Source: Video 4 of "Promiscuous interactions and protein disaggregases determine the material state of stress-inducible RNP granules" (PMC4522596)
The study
The authors examine the material properties of P bodies and stress granules, RNA-protein compartments without a membrane, in living budding yeast and in human cells, and ask how these granules assemble.

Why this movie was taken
It tests how P bodies respond to 1,6-hexanediol, an aliphatic alcohol known from earlier work to interfere with weak hydrophobic interactions. Living budding yeast express Lsm4, a P-body protein, tagged with GFP (green) from its own promoter. Cells were kept in medium without glucose for 30 min, then received 5% 1,6-hexanediol (left, as labelled in the last frame) or medium only (right, "Control"). The printed clock gives time without glucose (-glc), from 30 to 65 min, over 6 frames; the exact interval is not stated. The first frame does not carry the treatment labels. Wide-field fluorescence; the methods describe deconvolved maximum projections of 8-14 images. Scale bar length is not stated for the movie (5 µm in the related figure).

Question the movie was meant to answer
Does the distribution of Lsm4-GFP change over time in glucose-starved cells given hexanediol, compared with cells given medium only?

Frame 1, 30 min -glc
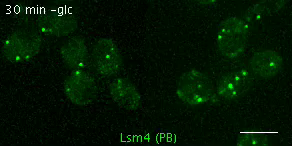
Lsm4 belongs to the Lsm1-7 ring, which in yeast binds the 3' ends of deadenylated mRNAs and promotes their decapping; a related nuclear ring, Lsm2-8, also contains it. In other work, glucose loss shuts down translation initiation within minutes, so mRNAs leave polysomes and gather with Lsm1-7, Dcp1/Dcp2, Edc3, Dhh1 and Pat1 in P bodies. No membrane encloses these granules: RNA binding, folded-domain contacts and weak interactions between disordered regions, including Lsm4's own Q/N-rich tail, help hold them together. Hexanediol will test how much they depend on weak hydrophobic contacts.

After 30 min of starvation, the cells have already assembled P bodies. Most hold one to several compact Lsm4-GFP foci, and one cell in the control group has about four. Lsm4 is nevertheless split between two pools, since a dim signal fills the cell bodies around the foci; the darker interior areas are probably vacuoles. Assembly varies between cells: one in the group destined for hexanediol shows mostly grainy signal with only weak foci, and the control cells tend to have more. Each group is therefore best compared with its own starting state. A maximum projection shows foci from all depths, so neighbours may not touch.

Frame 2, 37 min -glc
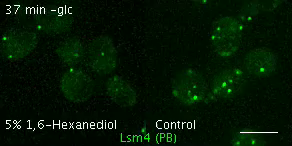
P bodies on the hexanediol side have begun to shrink and disappear within at most 7 min of treatment, while those in control cells largely hold. About half of the foci visible in the main treated cells at 30 min are gone: cells that held two have kept only the brighter one, and the far-left cell, which had three, now has two. One cell's strong focus has given way to a faint patch, though a granule that moved out of focus would look the same. Strong Lsm4 foci persist in places, including one in a sliver of another treated cell now entering view at the inner border of the treated field. Control cells keep most of their foci, although one granule has lost about half its signal, so starvation and imaging alone do not explain the treated loss.

Hexanediol probably weakens hydrophobic contacts among disordered tails, so that Lsm4 leaves the granules faster than it rejoins. Its entry may set the pace here: the authors' companion legend reports dissolution within 2 min at 10% in cells made leaky with digitonin. Small foci would be expected to fall below detection first, and RNA binding or folded-domain contacts may hold the survivors together. The diffuse pool has not brightened, so release of Lsm4 into the cytosol is inferred.

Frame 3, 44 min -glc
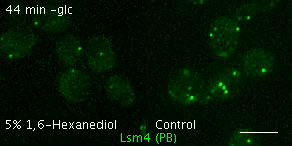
P bodies continue to lose Lsm4 in hexanediol, but slowly and unevenly. In the far-left treated cell, one of the two foci has nearly faded into the cytoplasm while the other persists unchanged. The lower treated cell's single focus has dropped to about half its contrast, and its grainy neighbour looks more uniform. The partly visible cell at the inner border has also lost signal from its bright focus. By contrast, the central cell's focus and the one in the upper-left cell change little. The alcohol is probably shifting the balance from Lsm4 binding toward release, with granules differing in size, RNA content or exposure giving way at different times.

One treated cell argues for caution: where only a faint patch was seen at 37 min, a distinct focus is back, now at the cell edge about 1 µm away. The granule may have moved out of focus and returned, or Lsm4 may have regathered.

Control cells mostly keep bright P bodies, with some dimming. In one, a granule now sits between two others, about 0.6 µm from each, giving a row of three that remain distinct. This shows movement, not fusion; they may also sit at different depths.

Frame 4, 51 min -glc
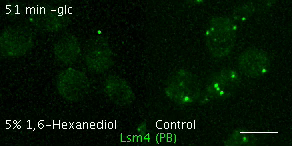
Hexanediol-treated cells continue to lose Lsm4 from their P bodies, while starved control cells still hold theirs. In the far-left treated cell, the surviving focus has faded to a faint spot. The cell whose focus had returned at its edge now shows only diffuse Lsm4, and its neighbour's central focus is weaker. Two treated cells still have clear granules: the upper-left cell keeps a dimmer but compact focus, and so does the partly visible cell at the inner border. Continued disruption of weak contacts probably lets Lsm4 leave even the more resistant granules, but not at the same rate everywhere, and the cytosol still does not brighten.

One bright focus has appeared at or just beyond the upper edge of a treated cell, brighter than any other on that side. It could be a granule that moved into focus, a newly formed one or a particle outside the cell; its origin is unclear.

In controls, the strong foci persist while some weak ones fade. Within the row of three granules, the middle one has moved to about 0.5 µm from its brighter neighbour and slightly away from the other, and all three stay resolved, so there is again no evidence of fusion.

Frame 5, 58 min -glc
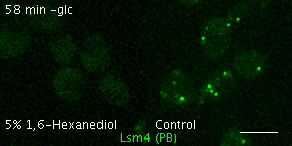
P bodies have almost disappeared from the main hexanediol-treated cells, where Lsm4 is now diffuse about 28 min after the alcohol was added. The far-left cell's last faint spot and the central cell's weak focus are gone. The upper-left cell's focus has faded to a weak remnant, partly hidden by the printed clock. Clearance is not complete: the partly visible cell at the inner border still shows a weak, blurred patch of concentrated Lsm4. Even the more persistent granules therefore seem to depend on hexanediol-sensitive contacts, with slow loss of Lsm4 outpacing rebinding. Some mRNA and other P-body proteins may have stayed together unseen.

The bright focus beside the treated cell has also vanished, so it was not a stable survivor, but dissolution, focal drift or a passing particle would all fit. The diffuse signal has dimmed to about two thirds of its starting level in both groups, so bleaching probably contributes and could mask released Lsm4.

Starved control cells keep their strong P bodies through the same imaging, so bleaching alone does not explain the treated loss. The row of three granules has spread to about 1.3 µm end to end, with the middle one moving back from its brighter neighbour. Granules that came within about 0.5 µm have separated again without fusing.

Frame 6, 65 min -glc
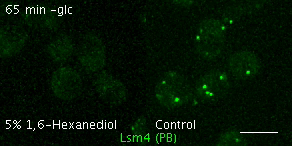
Lsm4 remains diffuse in the main hexanediol-treated cells, with slight graininess in one and a barely detectable remnant in the upper-left cell. The mostly dispersed state has therefore held for another 7 min although glucose is still absent, as expected if hexanediol keeps weakening contacts needed for condensation. The partly visible cell at the inner border is the exception: its Lsm4 signal, a blurred patch at 58 min, is now a sharp focus with a few weaker ones. Partial re-forming, or granules coming into focus as more of the cell enters view, would both fit, so complete dissolution cannot be claimed.

This movie has no washout. In the authors' companion movie, Lsm4 foci return in some cells within tens of minutes after an hour in 5% hexanediol, which argues against irreversible damage there. In other work, 10 or 30 min at 5% did not affect yeast growth, but 10 min altered the cytoskeleton and induced Hsp104 foci (PMC10376917), so indirect effects remain possible.

Starved control cells still hold bright P bodies after 65 min. Their granules are mobile: one has shifted about 0.7 µm within its cell and brightened. In the row of three, the middle granule has left its brighter neighbour and nearly touches the other, yet both are resolvable, so no fusion is seen. Overall, sustained Lsm4 assembly appears to need hexanediol-sensitive contacts, although the fate of mRNA and other P-body proteins is unseen.

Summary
Glucose starvation makes yeast gather Lsm4, probably with repressed or decaying mRNA, into P bodies held together by RNA binding, folded-domain contacts and weak contacts between disordered tails. At 30 min without glucose, most cells in both groups had compact Lsm4 foci above a diffuse pool. With hexanediol, about half of the visible foci were gone by 37 min. Loss was then slower and uneven: one focus returned at 44 min, and a bright focus of unknown origin appeared beside a cell at 51 min only. By 58 min Lsm4 was almost entirely diffuse in the main treated cells, and it stayed so at 65 min. A partly visible cell at the inner edge of the treated field was the exception: its bright focus weakened to a blurred patch at 58 min, but sharp foci were visible at 65 min. Control cells dimmed and lost some weak foci, but kept bright, mobile P bodies to 65 min. Hexanediol probably shifted Lsm4 from binding toward release.

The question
Yes. In these starved cells Lsm4 changes from focal to largely diffuse with hexanediol, but remains focal with medium only. The movie answers this clearly for the main cells: both groups start with foci at 30 min, diverge from 37 min, and differ most at 58 and 65 min. The diffuse signal dims by roughly 40% in both groups, so starvation time and bleaching do not explain why only treated cells lose their foci. Few cells are shown, controls began with somewhat more foci, and one edge cell keeps foci, so complete clearance is not shown. The mechanism is only partly addressed: weakened hydrophobic contacts fit, and a companion movie shows foci returning in some cells after washout, which argues against irreversible damage. Indirect effects and changes in RNA or Lsm4 abundance are untested.

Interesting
1. Treated granules disappear at different times, some between 30 and 37 min and others after 44 min, and one cell still has foci at 65 min. Size, RNA content or hexanediol entry could differ. Entry is a good candidate, since the authors' companion legend reports loss within 2 min at 10% in digitonin-permeabilised cells. I am fairly sure of the variation, less so for single granules because foci can drift. Faster three-dimensional imaging with an mRNA label and a dye reporting entry would test this.

2. Diffuse Lsm4 does not brighten as foci vanish; it dims to a similar extent in treated and control cells. Bleaching is the likeliest shared cause. P bodies may hold too little of the total Lsm4 for its release to show, or protein loss may contribute. I am moderately sure of the observation, not of the cause. Integrated fluorescence per cell, bleaching controls and immunoblots would separate these.

3. Three control granules, in a row from 44 min, stay distinct through 65 min while the middle one shifts between its neighbours, coming within about 0.5 µm of one at 51 min and of the other at 65 min. They could be tethered, slow to fuse or at different depths. I am fairly sure no fusion is visible, but this says little about fluidity. Tracking contacts in three dimensions and photobleaching half a granule would help.

